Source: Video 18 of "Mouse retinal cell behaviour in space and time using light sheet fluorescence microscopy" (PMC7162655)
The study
The authors develop light-sheet fluorescence microscopy for imaging mouse eye tissue in 3D and over time. They apply it to retinal vessels in normal development and in the oxygen-induced retinopathy (OIR) model, in which pups are kept in 75% oxygen from P7 to P12 and then returned to room air. Abnormal vessels, including bulbous "vascular tufts" above the superficial vascular layer, then form.

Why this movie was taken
It is part of the live imaging of the OIR model and shows one retinal tuft. The retina is from an mT/mG x Cdh5(PAC)-CreERT2 mouse given tamoxifen, so endothelial cells express GFP (green, the only channel shown). By the general methods, OIR retinas were imaged at P17, as freshly dissected pieces in agarose at 37 °C, and each frame is a maximum intensity projection, drift-corrected and background-subtracted. Single panel; one image per minute; the printed clock, read as h:min:s, runs from 00:00:00 to 02:22:00. Scale bar 10 µm.

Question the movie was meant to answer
How do the endothelial cells of a tuft, and any protrusions from them, behave over time?

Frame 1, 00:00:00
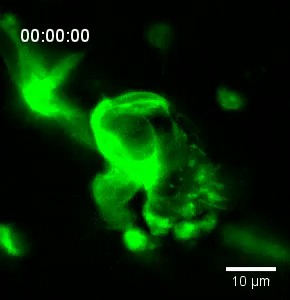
Endothelial cells here form a vascular tuft, a bulbous malformation of the retinal vessels. Normally, VEGF from hypoxic retina guides tip cells, whose filopodia sense the gradient, while stalk cells behind them build lumenised tubes. In OIR, high oxygen suppresses VEGF and capillaries regress; back in room air, the underperfused retina becomes hypoxic, VEGF surges, and endothelium grows misdirected toward the vitreous. The mG reporter is membrane-targeted GFP, so it outlines recombined endothelial cells and their fine protrusions; unrecombined endothelium, pericytes, glia and blood go unseen. The movie asks whether tuft cells are static or still remodelling and probing. The tissue is explanted, so blood flow is absent.

At the start, the tuft has a thick, curved endothelial wall around a dim, rounded space about 10 µm across, probably a lumen, although a nucleus or large vacuole could also exclude membrane signal. Arched membrane folds cap it, and a dimmer process appears to link it to a brighter, branching endothelial structure, though projection could superimpose separate depths. The opposite flank is much rougher, bearing fine spikes and small knobs that suggest filopodia and ruffles, with rounded lobes at its lower margin that could be blebs or cell fragments. One frame cannot show which of these are active.

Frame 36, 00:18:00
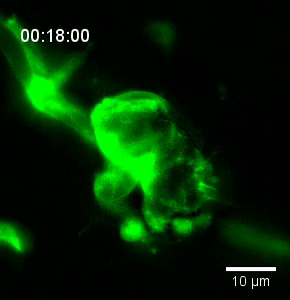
The tuft's endothelium is active, but its activity is polarised: the rough flank remodels its membrane within minutes while the thick wall and its connection to the neighbouring vessel hold their overall form. On that flank, at least five fine processes, the longest about 5-7 µm, shoot out at different points in turn, and each lasts only about 2-5 min; one reaches outward by 5-6 min and is gone by 9 min, another projects at 15-17 min. Short spikes and ruffles are rearranged between them. This supports filopodia and ruffles, probably driven by rapid actin assembly and disassembly, though no net advance of the flank follows. On the opposite side, beyond the large lobe, a faint fine process appears by about 5 min and stays put, so not every protrusion turns over so fast; its base is unseen.

The curved inner border of the rounded space fades by 15-18 min and membrane signal now spans part of it. A cell fold may be moving across, or an unpressurised lumen deforming, but an isolated body nearby fades steadily from the start and is almost gone by 18 min while the vessel keeps its signal, so a shift in imaged depth could contribute. The lower lobes persist for 18 min, longer than blebs that soon retract. Rounded cell parts or fragments fit, although endothelial blebs can persist when actin fails to re-enclose them, as seen in zebrafish overexpressing Marcksl1 (PMC7603353). Tiny labelled specks below them change place from minute to minute, as loose fragments would.

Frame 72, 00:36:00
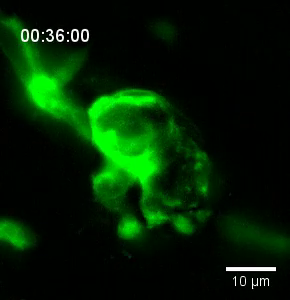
The tuft's rough flank keeps probing without growing: its endothelial membrane makes short-lived protrusions that retract before they can establish a sprout. The bundle of spikes present at 18 min is largely lost by 24 min, leaving knobs along the margin, and for several minutes no long process is seen. Then a burst follows: one process about 5 µm long projects at 29-32 min, a second appears nearer the upper shoulder at 31-33 min, and a third briefly crosses the lower margin at 31-32 min. By 36 min the margin is smoother, with bright patches but few long spikes. Such turnover probably reflects filopodial actin assembling and collapsing, without the lasting adhesion or directional cue needed for advance; reduced signalling in the explant could also contribute. By contrast, the faint process beyond the large lobe, on the opposite side, keeps its place throughout, so it may be anchored, or may be a retraction fibre.

The smooth border inside the tuft returns, becoming a clear rounded contour at 30-36 min. Its earlier fading was therefore not lasting collapse or filling of the space; reversible deformation or a depth shift fits better. Whether it encloses a lumen, a nucleus or a vacuole remains unresolved. The thick wall, vessel connection and lower lobes persist, so fast protrusion stays concentrated on the rough flank.

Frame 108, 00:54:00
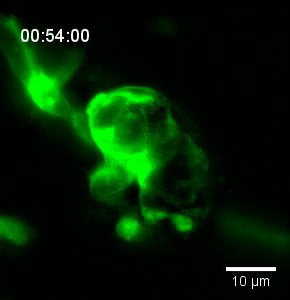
The tuft's rough flank shifts from spiky probing to a quieter, smoother membrane. Its bright knobs dim between 36 and 45 min, leaving a thin, curved endothelial sheet around a dark space. Some texture briefly returns at the edge near 48 min, but no long spikes replace those lost. The ruffles have probably been resorbed as their actin disassembled. However, the whole flank dims with its knobs, to well under half its starting signal, so a depth shift or bleaching could account for part of the change; the thick wall is too bright in this display to show whether it fades too.

Probing has not stopped altogether: a faint, fine process appears just beyond the tuft's upper shoulder at 45-51 min and is gone by 54 min. Its base is too dim to trace, so it is only probably a filopodium. The faint process on the opposite side, beyond the large lobe, weakens from 37 min and is lost by about 43 min, having lasted more than half an hour.

Inside the tuft, the rounded contour becomes a nearly complete ring around 48 min, then its side straightens and a small membrane patch appears above it by 54 min. A deformable cell body or vacuole now seems as plausible as a lumen. The main wall and the lower lobes beside it persist, without sprout advance.

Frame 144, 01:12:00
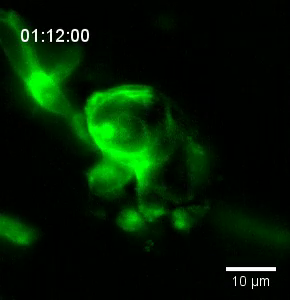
The tuft's endothelium is now changing shape mainly from within, while its outer flank makes no lasting protrusion. That flank still carries small bright specks at 57 min, but by 66-72 min these give way to a smooth, dim sheet and a diffuse patch, with no new long spikes. This continues the decline in probing, although a depth shift could blur fine processes.

Inside the thick wall, an angular block of membrane rounds into a knob by 69-72 min. Haze spreads through the adjoining space from about 63 min, and a smaller curved contour lies beside the knob at 72 min. A cell part or fold reshaping itself fits this better than an empty, fixed lumen, though overlapping depths could mimic it. The cap's folds also separate into nearly parallel ridges.

The lower lobes persist. The tiny labelled specks below them, present on and off since the first minutes, are conspicuous again from 61 to 72 min and typically lie a few micrometres from where they were a minute before. They behave as loose fragments; they may be endothelial, but no release is visible.

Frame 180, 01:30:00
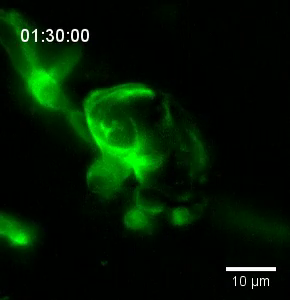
The tuft's endothelium continues to remodel from within, while its outer flank still forms no sprout. The rounded knob inside the thick wall shrinks to a narrow spindle by about 81 min, then becomes a small forked fold by about 85 min, which is clearest at 88-90 min, so it was not a stable cell body. As it shrinks, a smooth contour beside it sharpens into a partial ring about 6 µm across. Membrane probably folds or is drawn around a vacuole, nucleus or small lumen-like space; the fork could be ruffled membrane, but changing depth could contribute.

Below this ring, the thick membrane junction pushes a short, broad extension toward the rough flank at 87-90 min, resembling a lamella more than a filopodium. Meanwhile the strand from the junction to the lower lobes thins to a thread, perhaps because its membrane is retracting or being stretched, but the lobes stay in place. The flank's diffuse patch becomes a thin, curved sheet. A very faint fine line extends outward below the lower lobes from about 78 to 86 min and is then lost, perhaps a filopodium there. The loose specks nearby still change place between views.

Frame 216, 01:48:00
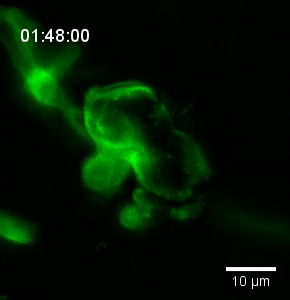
The tuft's endothelium now remodels mostly at its base, where membrane from the thick junction becomes a smooth rim around the once-rough flank. The broad extension shrinks from about 97 min and is gone by about 101 min, so it was a transient lamella at most. The junction's lower arm meanwhile appears to lengthen into a thin curve, faint by 95-97 min, distinct by 101 min and nearly continuous with the outer sheet by 105-108 min, bounding a dark space over 10 µm across. Endothelium may be spreading around a lumen-like cavity, or a cell may be swelling there, but a depth shift could reveal an existing wall.

The thread to the lower lobes loses visible contact with the junction, and its remnant rounds into a knob on one lobe, as expected if a tether retracts; the other lobe flattens. The larger lobe beside the wall becomes rounder and more evenly labelled.

Inside, the fork shrinks against the wall and the ring blurs. At the upper shoulder, a strand broadens into a small star-shaped patch that bears fine spikes by 97-99 min, and from 104 min a separate straight process, at first only about 2 µm long in view, lies just beyond it. These are probably filopodia, so probing had declined but not ended.

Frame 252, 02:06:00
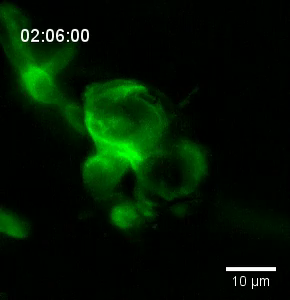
The tuft's endothelium is rounding into two rim-bounded compartments instead of extending a sprout. Beside the thick wall, the inner ring is about 8 µm across until 01:57, with a narrow loop of membrane between it and the wall where the fork had been. Membrane haze then spreads beyond the ring, and by 02:03-02:06 a curved far wall reaches the upper shoulder, bounding a dome about 15 µm wide. The once-rough flank closes into a broader-rimmed ring about 12 µm across with a dark centre. Cells could be swelling, or endothelium sealing around fluid-filled spaces, but a depth shift may simply bring existing walls into view, especially as the neighbouring large lobe loses its lower half over the same minutes.

The straight process beyond the upper shoulder stays throughout and grows: its visible shaft roughly doubles, from about 2.5 to 5 µm, as its tip moves outward by nearly 3 µm, and it brightens. It is probably a filopodium, longer-lived than those on the flank and perhaps anchored, though its base is not clear.

A faint strip again links the junction's lower arm to the knob by the lower lobes, so the tether I described as retracting may only have left view.

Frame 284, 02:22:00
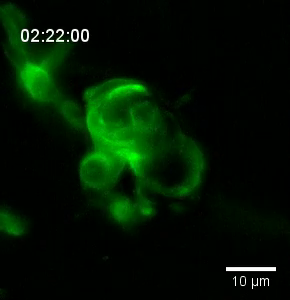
The tuft's endothelium does not keep the two closed compartments I described: the dome sharpens, then its far wall gives way. The dome is a crisp ring by 02:14, but the far wall buckles at 02:16 and is lost in haze by 02:19. By 02:22 a thin partition outlines a smaller chamber about 5 µm across inside the dome, while a faint outer line runs from the upper shoulder toward the flank ring, whose dome-facing side has opened. A thin wall may be collapsing and refolding, or cells rearranging around linked spaces. However, the large lobe beside the wall becomes a clear ring about 6 µm across over the same minutes, so changing depth remains a strong alternative.

A membrane patch thickens on the flank ring's lower rim from 02:08 and dims by 02:22, probably a passing ruffle. The probable filopodium reaches its greatest length, about 7 µm, at 02:07, with a thicker part near its base that comes close to faint membrane at the shoulder. It holds that length until 02:18, then shortens to about 4.5 µm but is still there at the end, so it has lasted at least 38 min without leading a sprout. Over 142 minutes the tuft remodels and probes, but no sprout advances, and its thick junction and vessel connection hold.

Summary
In OIR, hypoxic retina produces excess VEGF, and endothelial cells form tufts instead of orderly vessels. Membrane-targeted GFP shows this tuft's endothelium remodelling around a stable core: a thick wall, a junction and a link to a neighbouring branching vessel last throughout. At 00:00 one flank bears spikes and knobs, probably filopodia and ruffles. Fine processes up to about 7 µm long come and go there within about 2-5 minutes until 00:33, with a lull around 00:20-00:28; then the flank dims and smooths to 01:12. Remodelling shifts inward: a membrane block rounds into a knob by 01:12, then shrinks to a small fork by 01:25, while a broad extension from the junction appears at about 01:27 and recedes by 01:41. From about 01:37 the flank gains a smooth rim around a dark space. A dome beside the thick wall sharpens by 02:14, then buckles and is partitioned by 02:22. A process at the upper shoulder grows from 01:44 and lasts to the end. Rounded spaces could be lumens, vacuoles or cell bodies. The signal fades unevenly, and some neighbouring structures vanish while others stay bright, so depth shifts and bleaching could explain some changes. No sprout advances.

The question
The movie answers this partly. The tuft's endothelial cells are not static: they reshape their membranes while keeping a stable core, and they extend fine protrusions that do not become sprouts. The spiky flank at 00:00, the three brief processes at 00:29-00:33 and the smoother edge by 01:12 show probing and its decline. Spikes at the upper shoulder from about 01:37, and a process there from 01:44 to 02:22, show that probing resumes. Frames at 01:48 and 02:22 show the rounded rims. Individual cells cannot be separated, the shoulder process's base is unclear, and one explanted tuft cannot show what is typical in vivo.

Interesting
1. The flank changes from spikes to a smooth rim. Endothelium could be switching from probing to spreading or swelling, or losing activity in the explant. I am fairly sure the long processes stop there, less sure how much of the smoothing is real because the whole flank dims, and unsure of the cause. Testing: image LifeAct and individual z-planes, with fresh VEGF or a VEGFR2 inhibitor.

2. The large lobe beside the wall, irregular at 00:00, is a clear ring about 6 µm across by 02:22. It could hold a nucleus, vacuole or lumen, or be a swelling, injured cell. In the study's companion OIR movie (Video 19), a cell body also becomes thin-rimmed and a round, bleb-like ring appears beside it late on, so swelling or blebbing in the explant deserves a test. Confidence in swelling here is low because depth may have changed. Testing: add a nuclear dye, fluorescent dextran and a viability dye.

3. Fine processes have very different lifetimes. Those on the rough flank last about 2-5 minutes and one at the shoulder about 7, but the late shoulder process lasts at least 38 minutes, growing to about 7 µm, and a faint one on the opposite side stays from about 00:05 to 00:41. Attachment to matrix or another cell could stabilise the long-lived ones. Confidence is good for the durations, low for the cause, and the faint one has no visible base. Testing: label matrix, macrophages and neighbouring endothelium, and measure many filopodia in 3D.

